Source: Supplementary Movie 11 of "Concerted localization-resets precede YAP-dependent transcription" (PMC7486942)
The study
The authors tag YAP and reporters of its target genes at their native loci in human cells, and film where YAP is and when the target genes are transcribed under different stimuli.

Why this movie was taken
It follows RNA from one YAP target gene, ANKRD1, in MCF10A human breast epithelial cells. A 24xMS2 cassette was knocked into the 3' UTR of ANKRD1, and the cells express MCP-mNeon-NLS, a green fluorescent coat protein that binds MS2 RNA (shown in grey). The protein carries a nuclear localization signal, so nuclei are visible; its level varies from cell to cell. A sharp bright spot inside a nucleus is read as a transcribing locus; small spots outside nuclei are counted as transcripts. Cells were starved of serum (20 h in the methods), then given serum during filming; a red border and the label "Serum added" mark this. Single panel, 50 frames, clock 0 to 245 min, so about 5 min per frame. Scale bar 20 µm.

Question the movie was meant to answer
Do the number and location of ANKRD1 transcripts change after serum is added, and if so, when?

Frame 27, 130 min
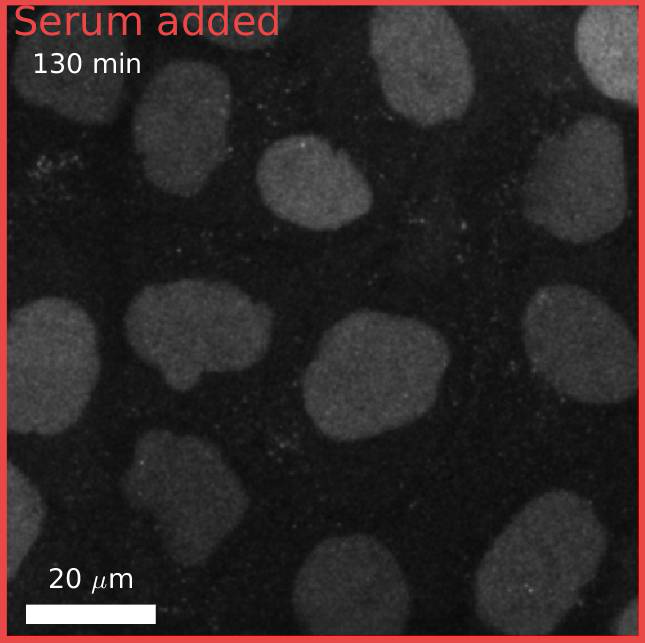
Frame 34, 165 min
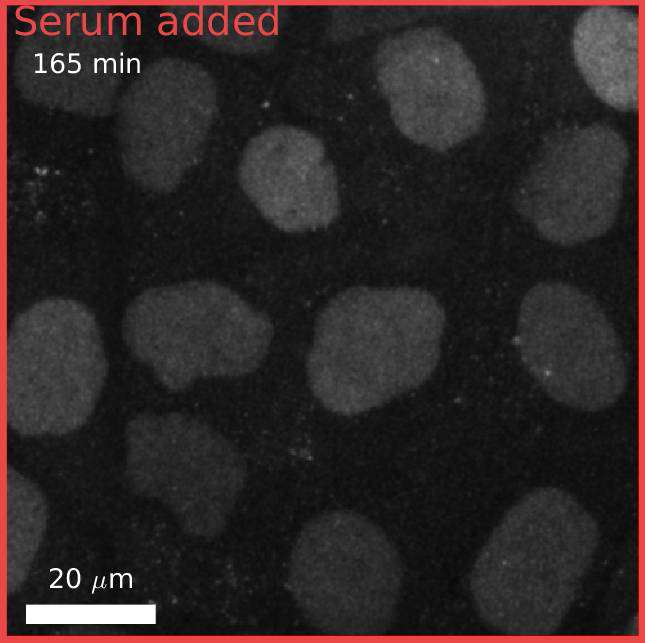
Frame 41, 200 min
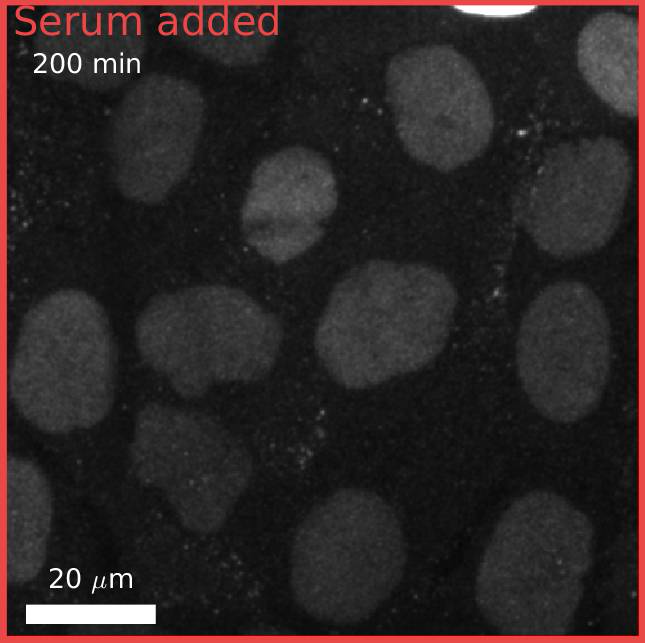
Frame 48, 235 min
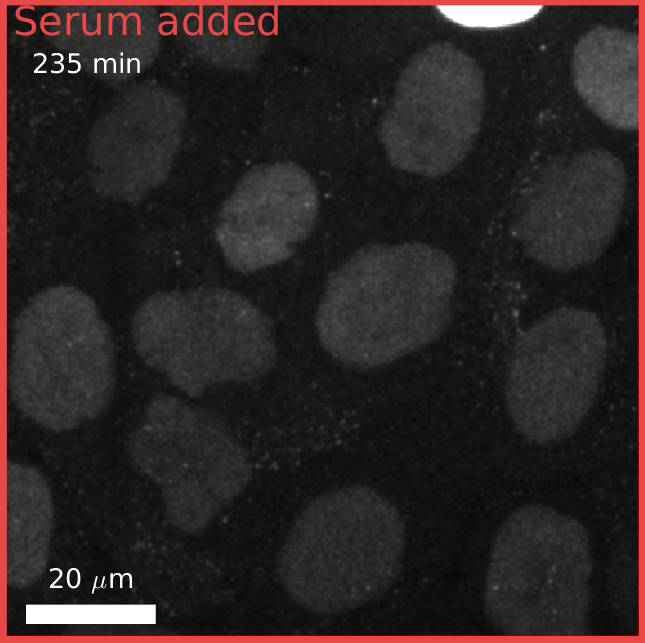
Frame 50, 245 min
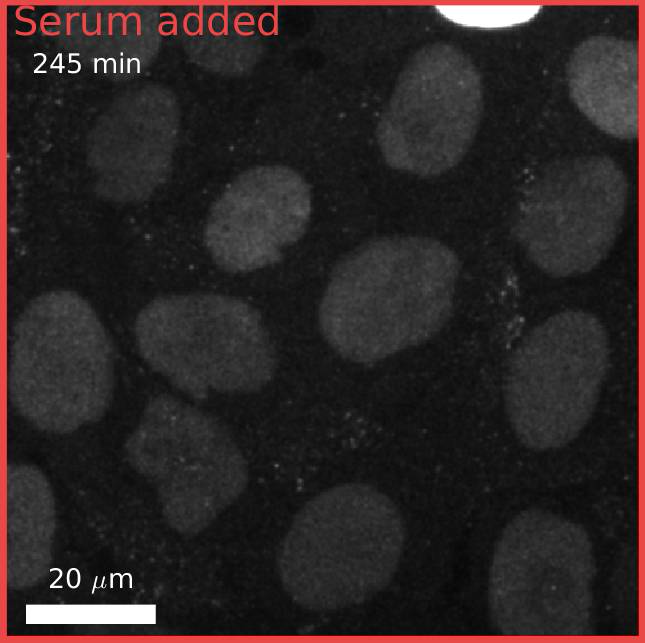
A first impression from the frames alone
Cytoplasmic ANKRD1 reporter specks align in a column, condense into a compact bright knot, then disperse within about 10 min. Seen: a loose column runs past the upper right-edge nucleus at 195-210 min, its lower end becomes a tight knot by 215-220 min, and at 230-245 min the same area holds many dimmer separate points. Inference: reversible clustering fits RNAs gathered by a granule, a motor-driven process or a narrowing cell margin better than a solid coat-protein aggregate. The background does not predict where this RNA goes. A fold or cell edge passing through the focal plane, or MS2 decay fragments, could look similar.

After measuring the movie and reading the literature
ANKRD1 RNA specks bunch near a cell edge
In one film, green specks marking ANKRD1 RNA form a column between cells, and one bunch in it brightened and loosened over about 20 minutes, then brightened again; why it does so could not be tested.

First, what could not be shown. No membrane marker, z-stack or granule marker exists for this movie, and the paper says ANKRD1 single-molecule FISH failed, so the specks are not proven whole mRNA. I tested whether edge motion drives bunching in the one cell with a visible edge: it did not track it (Spearman 0.12 and -0.26, both p above 0.2). The outline was rough, so the test is weak.

What is seen is one event. After serum, specks of a green RNA-binding coat protein form a column beside the right-hand nuclei, and one part becomes very bright. Speck signal rose from 7917 at 210 min to 20747 at 220 and fell to 9949 at 230; controls stayed below 500. Frames are not repeated or saturated, and nuclei stay equally sharp.

The first reader's account needs correcting. The knot is several puncta. Signal is not conserved and the knot's area barely changes, so it is mostly brightening. Bright groups return at 240-245 min. Similarly bright patches occur elsewhere, one before serum.

Specks tend to lie near margins, but the evidence is narrow. In one neighbouring cell they were enriched near the outline in 16 of 21 frames, by a median factor of 1.29; at least four early frames ran the other way. Movie 12 shows one process with specks at its tip, alternately tight and loose. Its movement lies within that of nearby nuclei, so retraction is not shown. A clear repeat appears in 1 of 3 other movies opened. AREG reporter cells have smaller clusters (median 9 and 5 against 41 and 28) but are not speck-free, and settings differ.

My best explanation, at about 55%, is that reporter particles sit near margins and their local bunch changes, with some signal entering or leaving the plane. A thin edge tilting through focus is a strong rival (about 33%).

The paper describes accumulation of 'membrane-localized' ANKRD1 transcripts and Fig. 5h shows strings and clumps. I found no description of rapid bunching, and Supplementary Figs 4 and 5 concern other things. The nearest opened paper, Moissoglu 2019, reports RNA coalescing at retracting protrusions and proposes fast release. What remains new is a single live episode with another RNA reporter in an epithelial sheet.

Decisive test: 3D imaging with a membrane marker and ANKRD1 FISH.

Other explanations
Thin margin or fold tilting through the focal plane (about 33%, may coexist). FOR: summed signal doubles then nearly halves while knot area barely changes. AGAINST: nuclear sharpness flat, which does not test local height. Needs z-data; not available.

Reversible RNA granule or KIF1C-type condensate as sole cause (about 7%). FOR: puncta bunch and separate. AGAINST: the knot is several puncta in a column. Needs granule marker; not available.

MS2 decay fragments, or coat protein in lysosomes/debris, as sole cause (about 5%). FOR: ANKRD1 single-molecule FISH failed in the paper; the left cluster is bright before serum; rod-like bodies in Movie 12. AGAINST: smaller clusters in AREG, though settings and RNA abundance differ.

Solid coat-protein aggregate: disfavoured by rearrangement within frames.

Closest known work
NEAREST, opened by passages: PMC6639073 (Moissoglu 2019). Same: peripheral RNAs occur as singles or multi-RNA clusters at protrusion tips; coalescence accompanies retraction; fast disassembly is proposed. Different: APC-dependent RNAs in mesenchymal cells, and the authors say live imaging was too short to settle assembly/disassembly. Left as new here: a different RNA reporter (ANKRD1), an epithelial sheet, one bunch followed live; retraction is not shown here.

PMC5638855 (opened by passages): contractility and LPA promote protrusion localization of APC-dependent RNAs; no ANKRD1 passage returned.
PMC11875308 (opened by passages): RNAi machinery at epithelial junctions; no dynamics or ANKRD1 passage returned.
Abstract only: PMC8594469 (KIF1C transport), PMC11294625 and preprint PMC10634753 (KIF1C condensates, reversible puncta), PMC12072362 (ANKRD1 protein and lamellipodia).

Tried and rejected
Edge motion drives bunching: no correlation in the one cell tested (noisy outline, weak test). Movie 12 tip retraction: motion lies within that of nearby nuclei. Conserved compaction: rejected. One-off dispersal: rejected, groups return. Whole-field refocus, repeated frames, saturation: not found. Edge at the knot itself: too faint. Checks lost their printed output; only pictures used. Movie 12 tip track after frame 17 jumped to a nucleus and was not used.

